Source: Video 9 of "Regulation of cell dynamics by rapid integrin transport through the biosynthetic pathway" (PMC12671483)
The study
The authors follow newly synthesized α5 integrin, a subunit of the fibronectin receptor α5β1, in cultured human U2OS cancer cells. They use the RUSH system: the tagged integrin (SBP-EGFP-integrin α5, "RUSH-α5") is held in the endoplasmic reticulum (ER) by a streptavidin-KDEL hook until added biotin frees it, so its transport starts at a known time.

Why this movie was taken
To follow RUSH-α5 live together with an ER marker, ERoxBFP, in a cell plated on fibronectin (10 µg/ml). Left panel: RUSH-α5 alone in inverted greyscale (darker means more signal). Right panel: the same cell merged, RUSH-α5 green and ER marker magenta; overlap looks white. Spinning-disk confocal, one frame per 30 s; the printed clock runs from -2.5 to 20.0 min. Biotin was added after the 0 min frame, so the earlier frames are before release. No scale bar is given.

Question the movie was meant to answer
After biotin is added, where in the cell does the α5 integrin signal go relative to the ER marker, and when?

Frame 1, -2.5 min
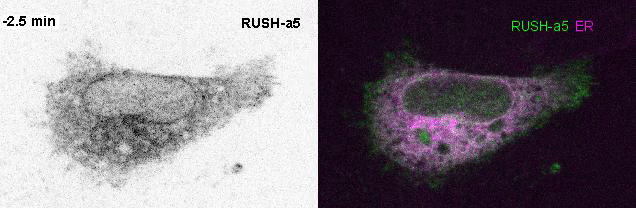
This U2OS cell is making α5 integrin, a membrane glycoprotein that is inserted into the ER as it is synthesized. From other work, α5 pairs with β1 in the ER, and the heterodimer normally leaves at exit sites in COPII carriers, matures its glycans in the Golgi and reaches the plasma membrane, where it binds fibronectin. Here the streptavidin-KDEL hook grips the SBP tag and holds α5 back; biotin will compete for streptavidin and free the waiting pool together, so its route can be timed against the ER marker.

At -2.5 min the hook is holding most of the pool. RUSH-α5 outlines the nuclear envelope, which is continuous with the ER, and fills the surrounding cytoplasmic network, densest beside the nucleus, where it largely overlaps ERoxBFP. Rounded gaps that lack both markers are probably vacuoles or other organelles the ER wraps around.

Retention is probably not perfect: the thin cell margins, a few faint short streaks at the protrusion tip and one small juxtanuclear patch show RUSH-α5 with little ER marker. Some integrin may have leaked to the surface and into tip adhesions, but the ER marker may simply be too faint in thin regions. The weak signal over the nucleus is probably background or out-of-focus ER light, so comparably faint signal elsewhere needs caution.

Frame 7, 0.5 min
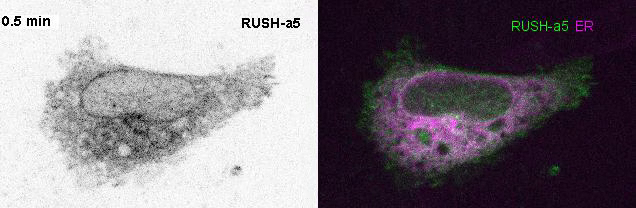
The hook keeps RUSH-α5 in the ER through the whole pre-biotin period, and half a minute into release the pool has not visibly moved. RUSH-α5 still follows ERoxBFP around the nuclear envelope and through the dense network beside the nucleus, with no burst of puncta and no new bright Golgi-like mass. This steady baseline means that later redistribution can be credited to biotin.

The lack of response at 0.5 min is expected: biotin must enter the cell and ER lumen and displace the SBP tag, and freed integrin must then reach exit sites. Some molecules may already be unhooked but still diffusing within the ER, which this movie cannot distinguish from retention.

The juxtanuclear patch and the RUSH-α5 at the margins were there before biotin, so neither is a product of release. The patch is about as bright as the densest ER in RUSH-α5 alone and stands out in the merge because ERoxBFP is missing there; it could be Golgi holding leaked integrin. The cell is also slowly spreading: its thin convex margin already widens before biotin, so spreading by itself cannot be read as a response to new integrin.

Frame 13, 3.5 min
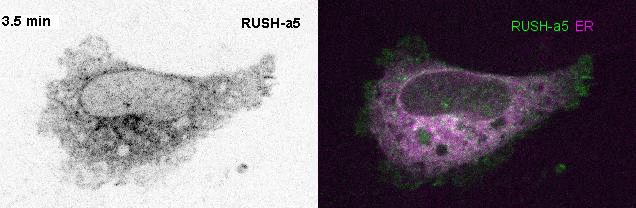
The freed α5 pool is starting to concentrate, the first sign that the hook has let go. Through about 2.5 min RUSH-α5 keeps its diffuse ER pattern; at 3.0 and more clearly at 3.5 min it gathers into clumps just beside the nucleus, with a few small puncta near the nuclear envelope. This is probably integrin collecting at ER exit sites and entering the ER-Golgi intermediate compartment or early Golgi, but without markers for these I cannot tell which.

Most α5 is still in the ER: the nuclear rim and network persist almost undimmed. The clumps still overlap ERoxBFP or lie against it, and the whiter merge there fits local α5 enrichment, since ERoxBFP itself stays steady.

The ERoxBFP-poor patch gains no α5 while clumps form next to it, which weakens my Golgi guess. Short streaks at the protrusion tip were already visible before biotin, so they are not evidence of delivery. The spot over the nucleus also predates the clumps. The convex margin has kept widening since before release, still ahead of any delivery.

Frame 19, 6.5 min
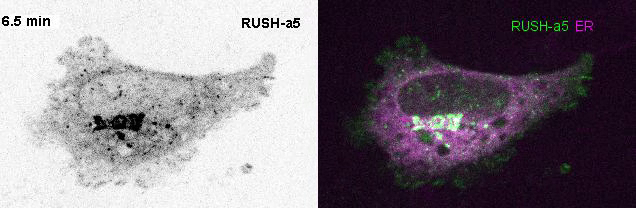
The freed α5 is now leaving the ER as a wave and converging on what is probably the Golgi. The loose clumps beside the nucleus thicken and join between 4.0 and 5.0 min, then from 5.5 min sharpen into a compact, ribbon-like mass with small satellites. Meanwhile RUSH-α5 begins to fade from the network around this mass, by about a fifth, while ERoxBFP persists, so cargo is moving out of an ER that stays in place. The ER arm toward the protrusion and the nuclear rim have barely dimmed, so most of the ER pool is still waiting. The mass looks whitish in the merge, but so strong a signal lying among dense ER cannot prove it is still inside the ER.

Scattered α5 puncta become more numerous from about 3.5 to 4.5 min, including over the nucleus, presumably in cytoplasm above or below it. They are probably exit sites or carriers heading to the Golgi; some could already be post-Golgi, and 30 s sampling does not show their direction.

The ERoxBFP-poor patch stays outside this mass, so my early guess that it was Golgi was probably wrong. Margin α5 is flat, so no surface delivery shows, although a few short streaks become clearer along the widened convex edge, probably adhesions using α5 already at the surface.

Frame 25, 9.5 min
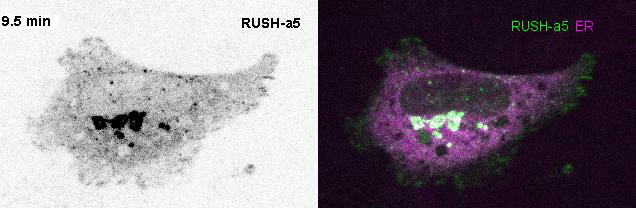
The ER is steadily giving up its releasable α5, and the probable Golgi now holds most of the concentrated cargo. Relative to before biotin, RUSH-α5 has fallen by about a quarter in the perinuclear network and along the nuclear envelope, while ERoxBFP still marks both clearly; the arm toward the protrusion, which hardly changed earlier, is now draining too. α5 far from the Golgi may simply take longer to reach it. A thin rim remains, so depletion is not finished. The juxtanuclear ribbon keeps its position but fills in and smooths into a few joined lobes, mostly by about 8 min. Incoming carriers probably load its cisternae, although display saturation could also hide its internal gaps. The nearby satellites persist as compact bodies, perhaps separate Golgi elements or ER-Golgi intermediates.

Small puncta thin out across the cytoplasm, which fits a slowing wave of ER-to-Golgi carriers and supports a pre-Golgi identity for many of those seen earlier. Those that remain could include the first post-Golgi carriers, but I see none traceably leaving the ribbon. The margins and protrusion-tip streaks show no sustained gain, so the integrin appears to be in Golgi transit, with no detectable surface delivery yet.

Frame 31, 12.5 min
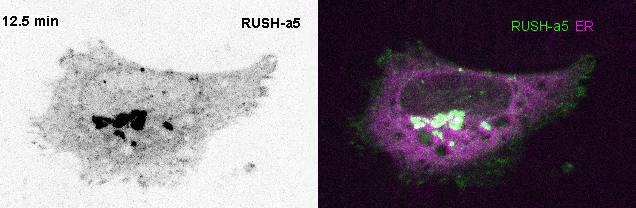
The α5 wave is now mostly parked in the probable Golgi, between ER exit and surface delivery. The juxtanuclear ribbon holds its place and outline while its last internal gaps shrink, but its signal levels off from about 10 min. The display is partly saturated, yet this suggests that cargo still arriving roughly balances cargo leaving or has become small. The ER keeps draining slowly: ERoxBFP still marks the whole network, whereas RUSH-α5 there falls to about two thirds of its starting level and leaves a faint nuclear rim, probably slow-release or still-hooked molecules.

The paired satellite becomes one compact body by 12.0 to 12.5 min; its halves may have fused or simply moved too close to resolve. Scattered puncta thin further, especially over the nucleus, consistent with ER-to-Golgi traffic running down.

One punctum between the nucleus and the concave cell edge strengthens by about 11.5 min and then stays put. It could be a post-Golgi carrier paused near the surface, but also a peripheral exit site or intermediate, and I cannot trace it back to the ribbon. Mean α5 at the margins is still flat, so surface delivery remains undetected. The cell edge is already moving, however: a thin sheet starts to advance between the convex side and the protrusion, so this protrusion begins before any measurable α5 gain.

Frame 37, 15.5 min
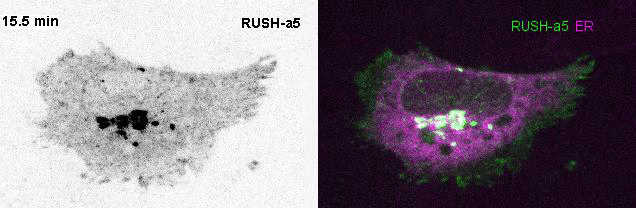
The freed α5 is probably starting to move from the Golgi to the cell surface. From about 13.5 min RUSH-α5 rises as an even haze across the thin, ERoxBFP-poor margins, by nearly a fifth by 15.5 min, after staying flat since release. This fits integrin entering the plasma membrane and spreading by diffusion. It is not only an effect of moving edges, because the convex margin brightens while hardly advancing.

Over the same minutes the juxtanuclear ribbon, most solid until about 13 min, begins to lose area, its lobes narrow and pale gaps reopen, suggesting that export now exceeds the dwindling supply from the ER; a small focus change could contribute.

The cell is changing shape as this happens. A broad lobe spreads at the blunt end opposite the protrusion and gains the most α5, about a third, while the neighbouring corner withdraws and gains none; the thin sheet on the convex side keeps advancing. New integrin could support this spreading, but both edges began to move before the gain. The streaks along the protrusion become clearer and may be adhesions, but they predate release, so I cannot say that new α5 is delivered directly to them.

The satellite beside the ribbon splits into two at 14.0 min, and the parts stay separate. The punctum at the concave edge elongates along it, but no carrier can be traced from the ribbon to the surface.

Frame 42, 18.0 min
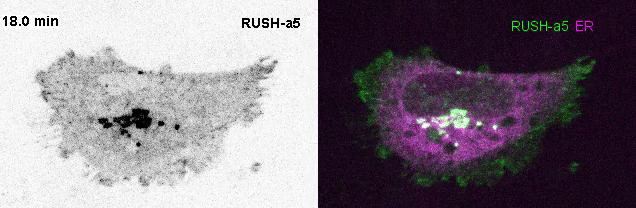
The probable Golgi is now losing α5 while α5 builds up at the cell periphery, which strengthens the case for surface delivery. The bright ribbon and its satellites lose roughly 15% of their strongly labelled area over these minutes: the outermost lobe notches at 16.5 min and thins into two joined pieces by 17.0 to 18.0 min, and pale gaps widen in the larger lobes. Export probably outpaces resupply, since RUSH-α5 barely marks the nuclear rim although ERoxBFP still does. The ribbon, a neighbouring vacuole and the surrounding ER also shift slightly toward the protrusion together, so some of the ribbon's reshaping may come from the cell body repositioning.

RUSH-α5 at the ERoxBFP-poor margins is now about a third above its level at 12.5 min, most strongly in the spreading lobe at the blunt end and its small edge lobes, and at the protrusion tip. Integrin is probably entering the plasma membrane, but ruffling or membrane folding could also concentrate signal there. Short edge streaks sharpen too, which could reflect adhesions capturing α5 on fibronectin, but no adhesion marker confirms this. In HeLa cells, other RUSH cargoes are exocytosed at hotspots beside focal adhesions [PMC6605799].

Small puncta appear for a frame or so, including one near the margin at 17.0 min. They may be post-Golgi carriers, but 30 s sampling hides their paths. The concave-edge punctum only fluctuates in length, so its earlier elongation was probably not directed movement.

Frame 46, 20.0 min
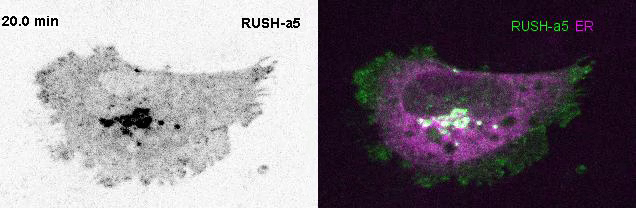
The freed α5 is now split between the probable Golgi and the ERoxBFP-poor periphery, with slow export probably continuing. The juxtanuclear ribbon still holds the brightest pool. In these last two minutes it changes shape more than it shrinks: its outermost lobe, in two joined pieces at 18.0 min, is one elongated body by 20.0 min, so part of its earlier notching may have been Golgi remodelling. Its strongly labelled area nonetheless remains about a fifth below that at 12.5 min, as expected if a modest share of the cargo has left. The satellites beneath the ribbon fade and lose definition, which fits local cargo loss or drift out of focus.

A few RUSH-α5 puncta appear between ribbon and nucleus at 18.5 to 19.5 min and are weak by 20.0 min. They could be post-Golgi carriers or late ER-derived ones.

α5 keeps rising along the margins, to about 40% above its level at 12.5 min, and fills the still advancing thin sheet on the convex side and the lobe at the blunt end, as expected for integrin in the plasma membrane. The movie thus supports ER exit from about 3 min, Golgi accumulation by 6 min and probable surface arrival from about 13.5 to 14 min; direct delivery to adhesions remains unproven.

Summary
The streptavidin-KDEL hook held SBP-tagged α5 in the ER, and biotin then released it together as a wave of secretory cargo. From -2.5 to about 2.5 min, RUSH-α5 followed ERoxBFP through the nuclear envelope and perinuclear network. From 3.0 to 3.5 min it gathered into clumps beside the nucleus, probably at exit sites and ER-Golgi intermediates. Between 4 and 6.5 min scattered puncta multiplied and the clumps joined into a compact ribbon, probably the Golgi. The ER drained gradually, the network near the ribbon first and the arm toward the protrusion later: RUSH-α5 there was down by about a quarter at 9.5 min and a third at 12.5 min while ERoxBFP persisted, so the cargo moved out and the ER stayed in place. The ribbon's signal levelled off at about 10 min and declined from about 13.5 min. From then α5 rose by about 40% at thin, ERoxBFP-poor margins, probably by insertion into the plasma membrane, where α5β1 could bind fibronectin. At 20.0 min the ribbon was still the brightest pool, so export was incomplete.

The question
Α5 separates from the ER marker into a juxtanuclear, Golgi-like mass, and probably then reaches the cell surface. The movie answers the question partly. ER exit is clear: the two markers share the nuclear rim and network at -2.5 min, clumps appear at 3.5 min, and by 9.5 min α5 is concentrated while ERoxBFP remains spread out. The ER colour in this file refreshes fully only about every 4 min, so finer timing rests on α5. Golgi identity is inferred, since no Golgi marker is present and the whitish ribbon lies among dense ER. Peripheral gain from 13.5 min, after a flat baseline and as the ribbon shrinks, supports surface arrival; it also occurs where the convex edge hardly moves. In the study's TIRF movie of another RUSH-α5 cell on fibronectin, α5 appears near the substrate at one edge at about 12 min, a similar delay. Still, some α5 was at the margins and protrusion-tip streaks before biotin, and no carrier was traced. Direct delivery to adhesions is not shown.

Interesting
The cell spreads in two phases: the convex margin widens from before biotin to about 5 min, and from about 9 to 12 min a sheet on the convex side and a lobe at the blunt end advance. New integrin might sustain the second phase, since the lobe gains the most α5 and a withdrawing corner gains none at first, but both edges start moving before the α5 gain, so cause is doubtful (low confidence). Edge area with and without biotin, or with Golgi export blocked, would test this.

A RUSH-α5 punctum at the concave edge, visible at 9.5 min, stays nearly fixed through 20.0 min. Its persistence is fairly certain, its identity is not: it could be a peripheral exit site, an intermediate or a stalled carrier. Sec31, ERGIC-53 and Rab6 markers with faster imaging, plus TIRF for fusion, would separate these.

A patch beside the nucleus contains RUSH-α5 but little ERoxBFP before biotin, does not join the ribbon, and dims less than the ER around it. It might be an endolysosome holding leaked or degraded α5, or autofluorescence (low confidence). LAMP1 labelling, an untransfected control and surface-antibody uptake would help.

